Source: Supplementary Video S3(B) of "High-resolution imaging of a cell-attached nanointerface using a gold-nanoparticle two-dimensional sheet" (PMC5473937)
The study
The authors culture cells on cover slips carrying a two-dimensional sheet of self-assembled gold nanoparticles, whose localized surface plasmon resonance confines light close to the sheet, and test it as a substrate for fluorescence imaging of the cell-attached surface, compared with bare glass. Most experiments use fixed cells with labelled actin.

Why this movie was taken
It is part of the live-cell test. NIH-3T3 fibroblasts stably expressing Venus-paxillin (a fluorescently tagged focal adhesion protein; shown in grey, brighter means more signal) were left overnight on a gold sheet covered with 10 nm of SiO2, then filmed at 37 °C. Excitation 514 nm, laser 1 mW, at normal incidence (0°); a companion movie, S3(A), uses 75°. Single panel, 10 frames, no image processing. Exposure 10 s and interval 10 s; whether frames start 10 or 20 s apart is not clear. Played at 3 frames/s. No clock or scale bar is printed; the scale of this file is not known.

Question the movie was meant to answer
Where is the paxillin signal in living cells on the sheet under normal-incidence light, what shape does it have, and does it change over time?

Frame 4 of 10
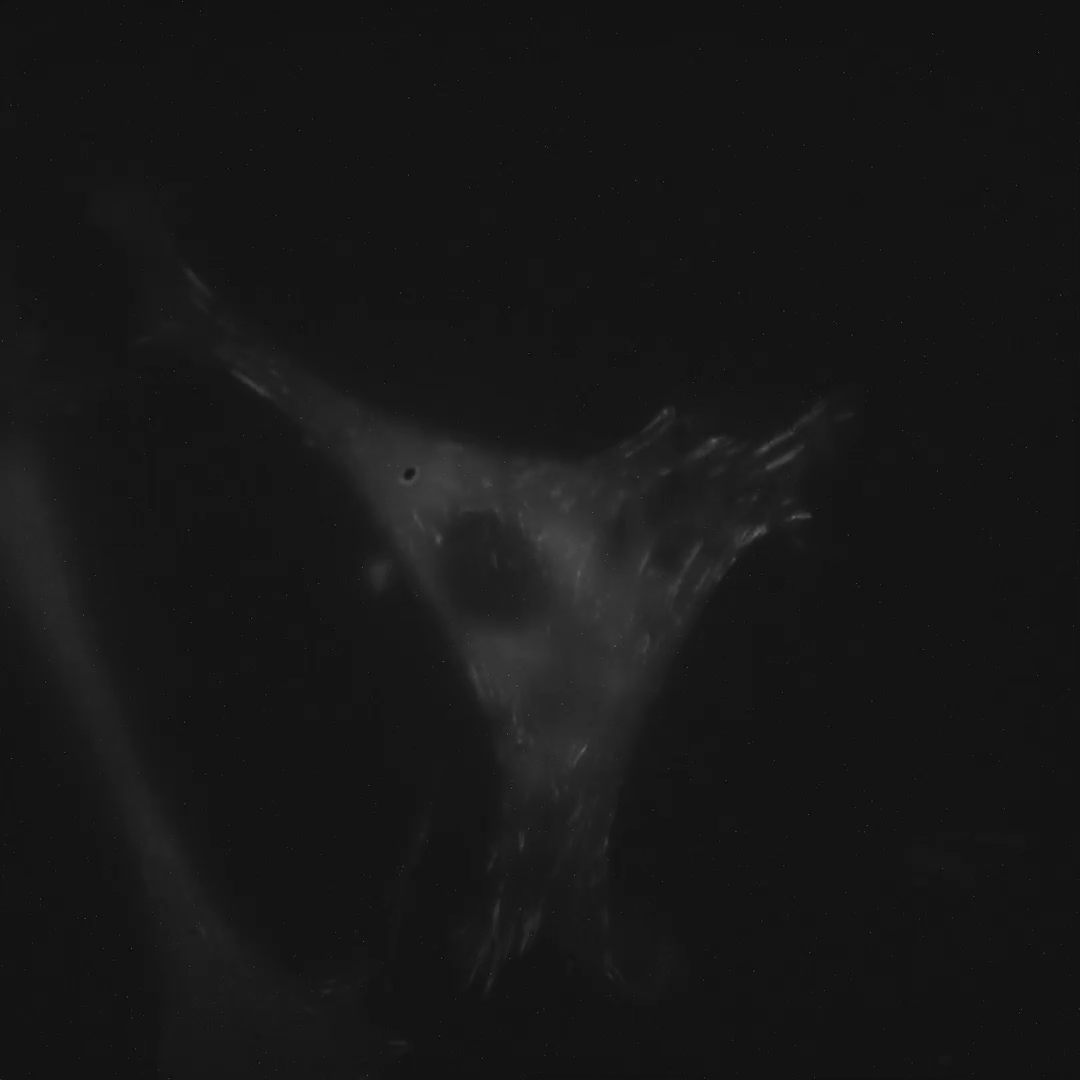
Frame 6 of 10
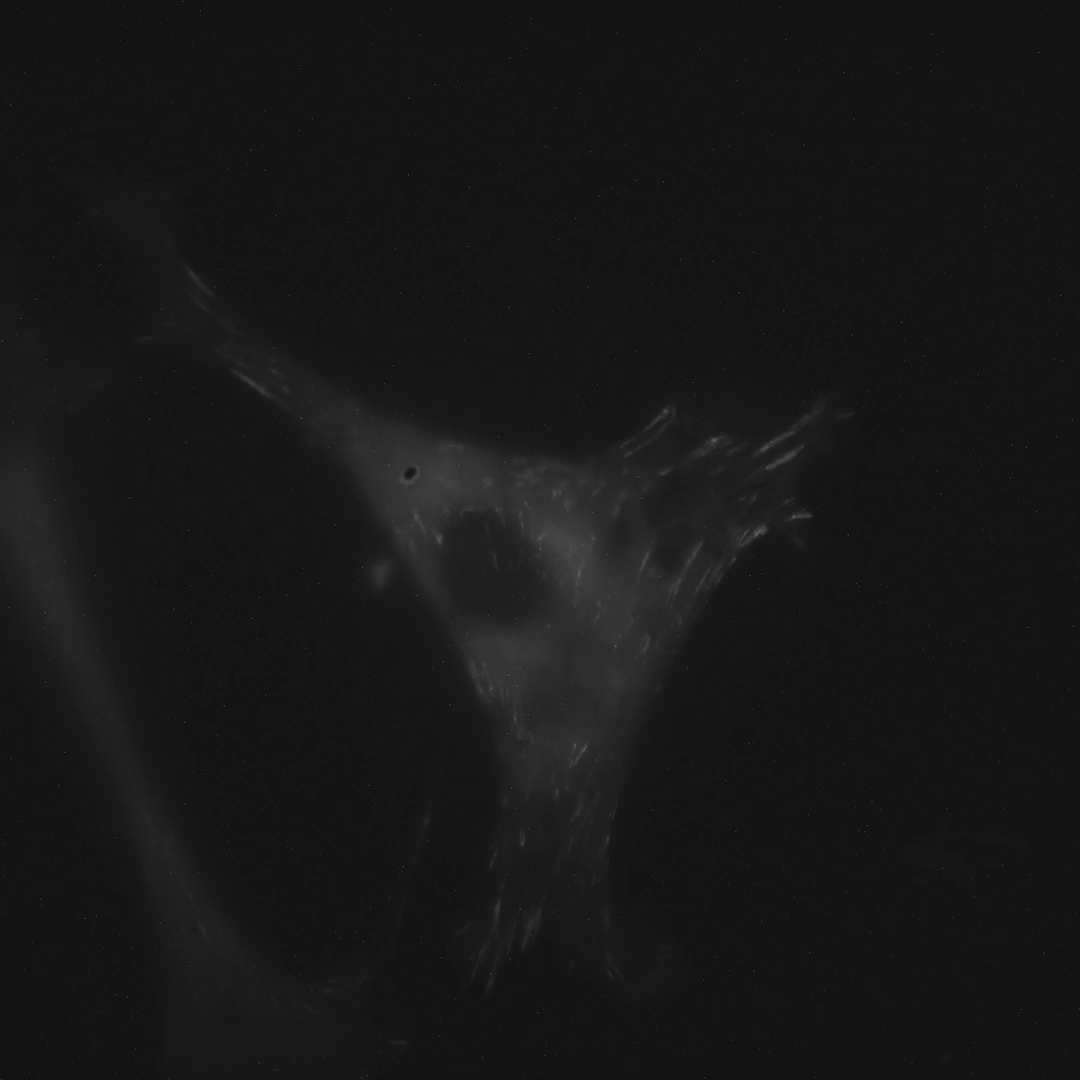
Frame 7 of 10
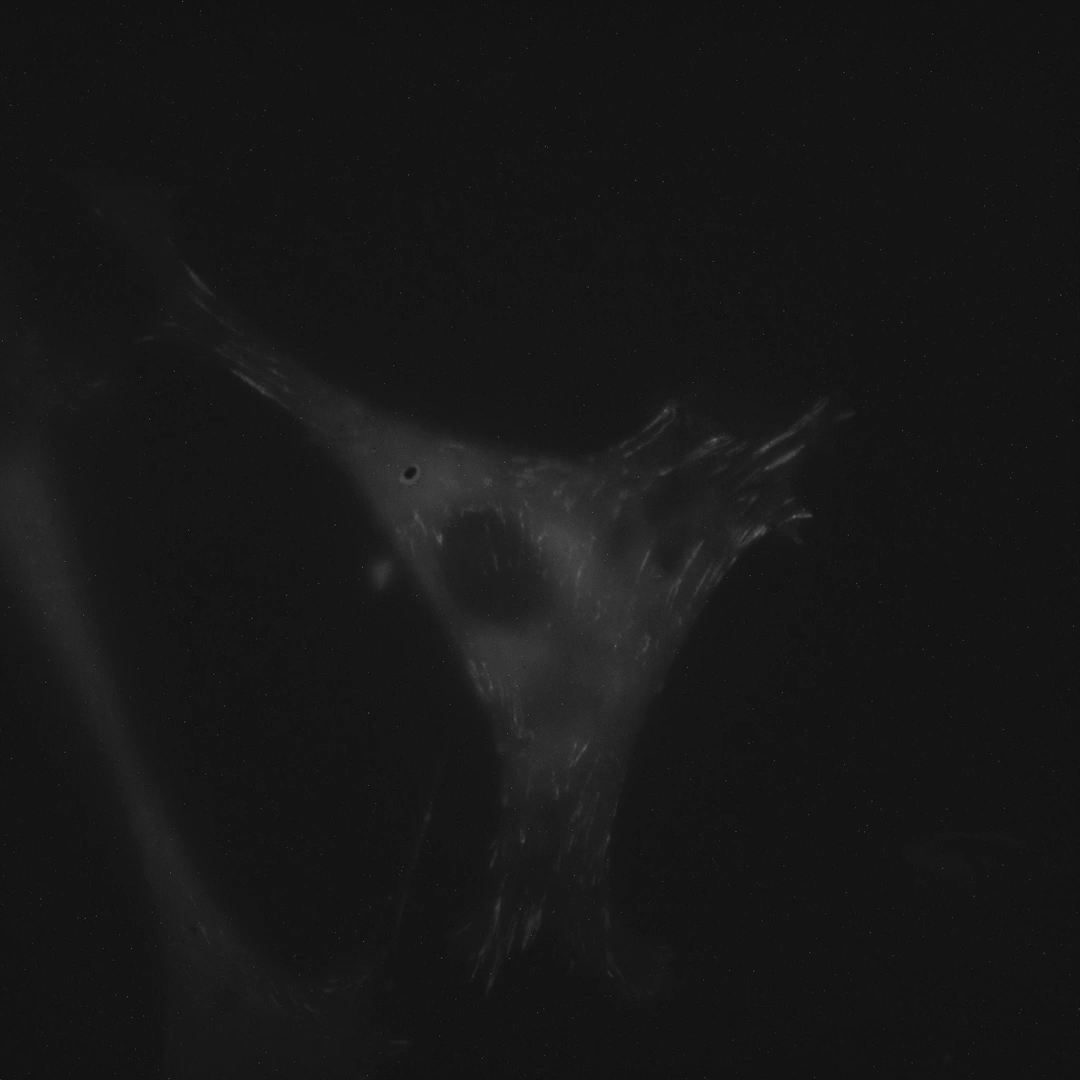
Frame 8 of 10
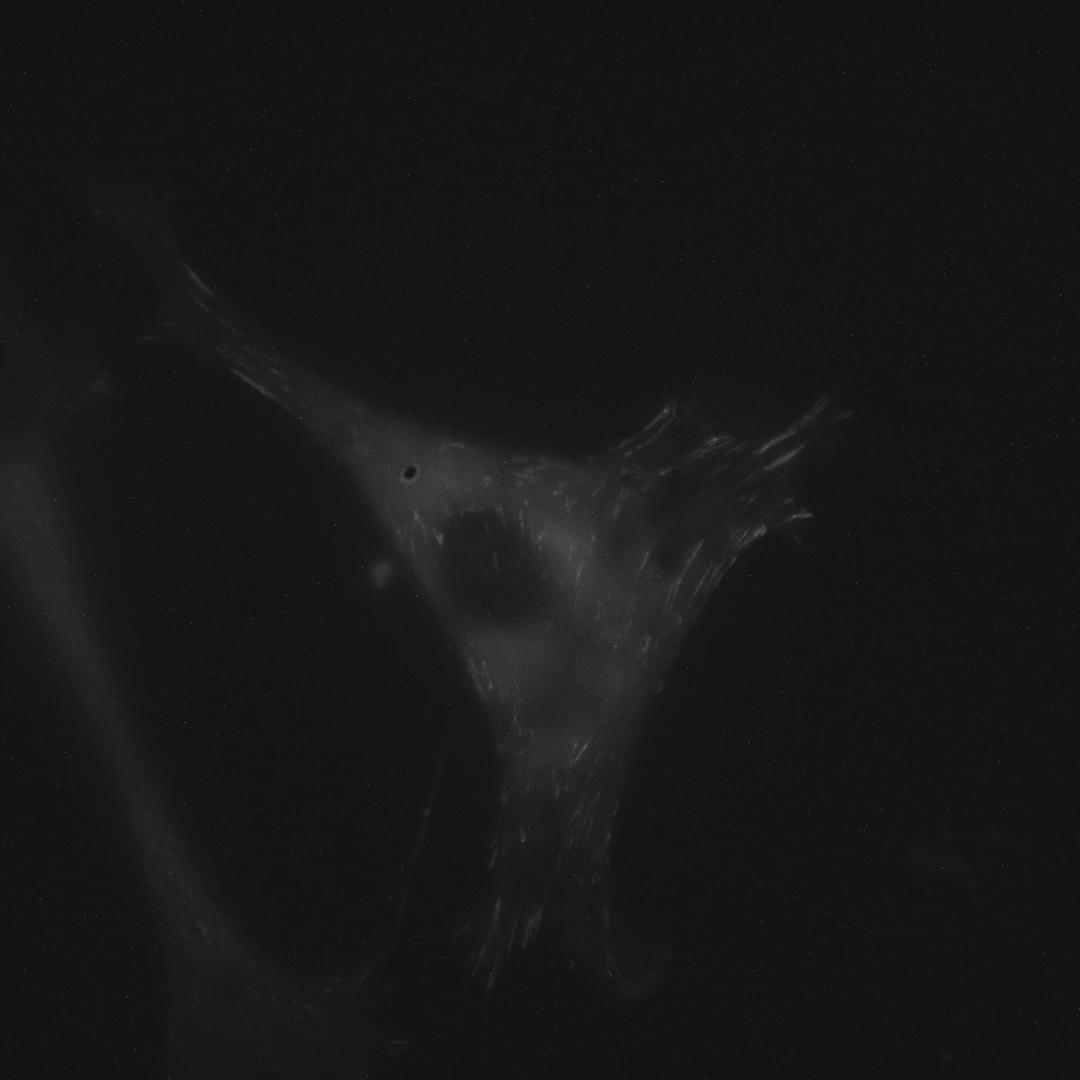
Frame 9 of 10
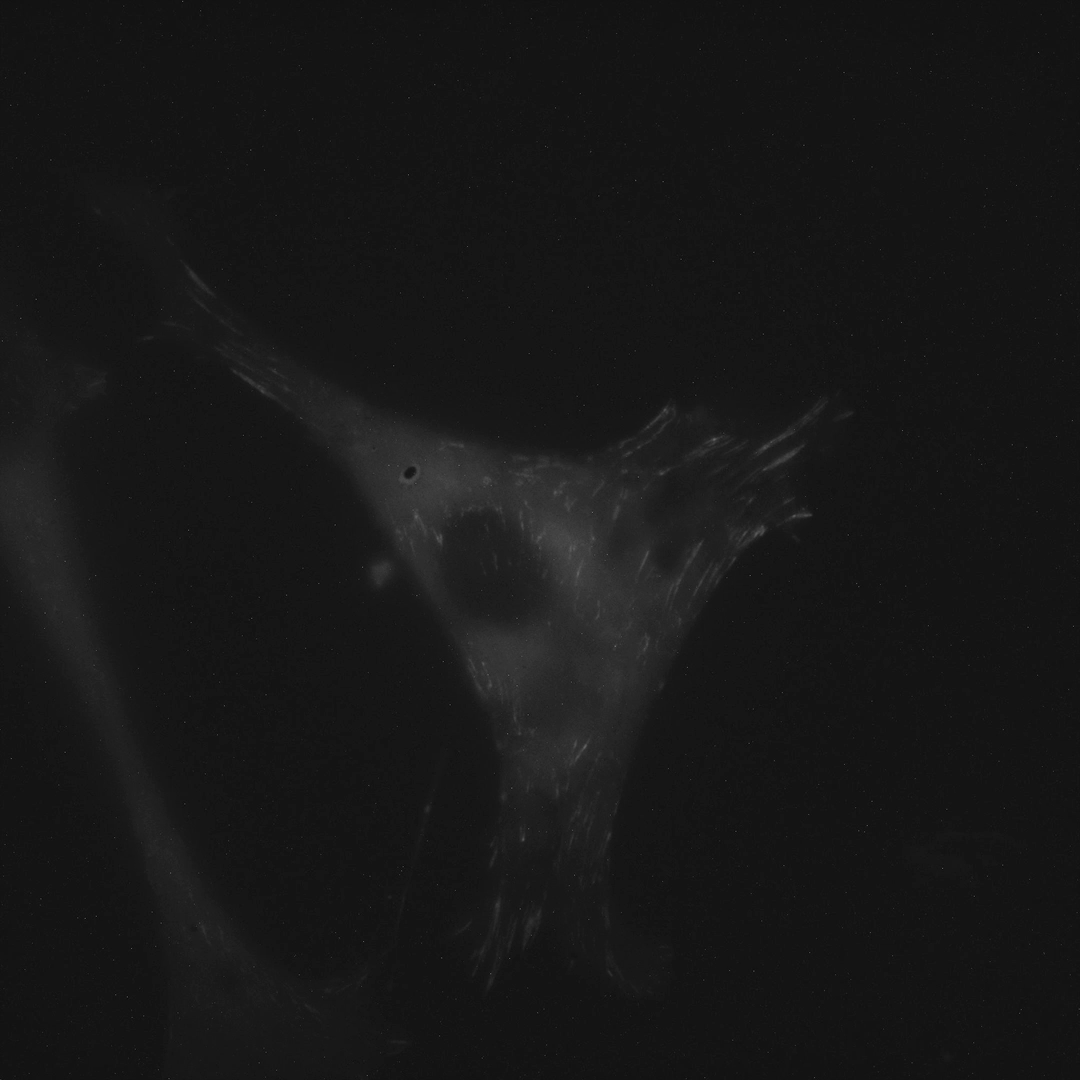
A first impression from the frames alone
Neighbouring adhesions in one arm behave differently: mid-arm sites slide inward while the arm's outermost anchors stay fixed. The frames show a bright mid-arm Venus-paxillin streak losing its outer end and shifting inward by about a third of its length, and a short edge streak moving by about its own length. The outermost streaks of the same arm hold still, so this is neither stage drift nor retraction of the whole arm. Adhesion sliding is known in fibroblasts, mostly at retracting edges. Sliding of inner sites behind fixed distal anchors is less expected. My inference is that the sliding sites have a weaker integrin-actin or integrin-matrix link, or that matrix on the silica-coated sheet gives way locally.

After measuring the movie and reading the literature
Some mid-arm adhesions slide; outer ones shorten
In one arm of one fibroblast, about half of the adhesion patches midway along shift inward by up to a micrometre while the outermost patches barely shift but mostly lose their outer ends; the pattern did not recur in three other arms.

Paxillin marks the adhesions by which a fibroblast holds its surface. The first reader saw mid-arm adhesions slide inward behind fixed outer anchors and suggested a weaker link or yielding matrix.

What speaks against it comes first. The outer streaks are not unchanged: of 4 measured at the arm's end, 3 recede at the outer end and 1 nearly holds. The pattern recurs in 0 of 3 other arms: on glass and in one gold movie the sites nearest the tip move most, and another gold arm shows no consistent slide. My own earlier reading, a rising shift from tip to base, does not survive merging neighbouring pieces (p=0.07, or 0.35 without one concave edge).

What remains is real but small. After removing a drift of about 4 px, the mid-left streak moves inward: outer end about 9 px, inner end 5-6 px, centre about 7 px, and tracking gives 7.8 px. At 0.123 µm/px this is 0.8-1.2 µm in 90 or 180 s. Both ends move, so simple fading does not explain it. The edge streak is ambiguous: its bright spot stays until frame 6 and reappears about 7 px inward. Across the arm, 4 of 8 mid-arm sites move more than 4 px inward, against 0 of 10 outer sites (p=0.023, bands chosen after seeing the data). Direct matching of first and last frames is noisier, with outer sites at up to 6 px.

The movement is seen; the cause is not. Ordinary contractile pull on weaker inner adhesions fits, but so does loss of paxillin at one end and gain at the other. Actin, force, integrin and matrix were not imaged, so the weak-link and yielding-matrix ideas cannot be judged. Sliding-like movement also occurs on glass, so nothing points to gold.

The source paper does not report it; its five figures show the sheet, the optics, and actin in another cell type, and the legends mention no sliding. Sliding beside stationary adhesions is known. The nearest paper opened, PMC8610420, has the terminal adhesion sliding and inner ones staying; inward movement in NIH-3T3 is measured in PMC8007706. Only the reversed order, in one arm of one cell, is left as new, and it did not repeat.

A fair test would film actin with paxillin in many arms, on glass and gold at equal exposure, with the mid and outer zones fixed in advance.

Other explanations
Directional turnover: paxillin lost at the outer end and gained at the inner end without dragging (about 25%). For: the edge spot jumps and leaves a dim streak, and the thick outer streak's brightness moves inward. Against: the mid-left streak keeps its shape while both ends move. Paxillin alone cannot settle it; photoactivated integrin or actin speckles would, and cannot be run here.
Focus or height change (about 10%): the supplement warns that small height changes alter visibility, and late frames look sharper. Against: neighbouring sites differ in direction and size.
Video compression and tracking error (about 5%): frames 1-4 are blocky and background noise rises from 1.05 to 1.48; the fan shows that frame-to-frame tracking can accumulate ~3 px. May explain the edge-spot jump, less easily a 7-9 px smooth slide.
Stage drift: real, ~4 px, removed; excluded as the sole cause.
Gold- or silica-specific matrix yielding: no support; sliding-like movement also occurs on glass. There is no matched glass movie at 10 s exposure.

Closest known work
Nearest: PMC8610420 (passages opened): Drosophila follicle cells with paxillin-GFP; stationary internal adhesions and a terminal adhesion that slides as the stress fibre shortens; it cites sliding adhesions in single cultured cells (those papers not opened). Same: sliding and stationary adhesions side by side. Differs: there the terminal one slides and inner ones stay; here, in one arm, the reverse.
PMC8007706 (passages opened): NIH-3T3, inward beta3-integrin displacement 0.21 µm/min in wild type and 0.42 in a mutant; the movement here is about 0.3-0.7 µm/min depending on frame interval. Same: cell line, direction, the weak-link idea. Differs: integrin mutant, no arm position.
PMC11217342 (passages opened): inward sliding of single peripheral adhesions with disassembly, after optogenetically raised contractility.
PMC9462884 (abstract only): tensin3 and talin in fibrillar adhesion formation.
Left as new: only the inner-over-outer order, in one arm.

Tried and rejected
My earlier gradient claim used overlapping pieces and failed clustering. Inward shift does not depend on distance from the nucleus in S3B (rho 0.05, 70 clusters) or S3A (rho 0.11, 50 clusters); in S3B 13 clusters move >4 px inward and none outward, in S3A 3 inward and 2 outward. Whole-region registration was contaminated by fixed hot pixels, which were then masked. The S3A dark dots disagree, so median drift was used; S1A and S2A drift came from off-cell sites. Half-maximum ends were unstable, so four settings were used; edgeR, fanA and outLong remain unreliable. Searches for the 1999-2001 sliding papers did not return them.

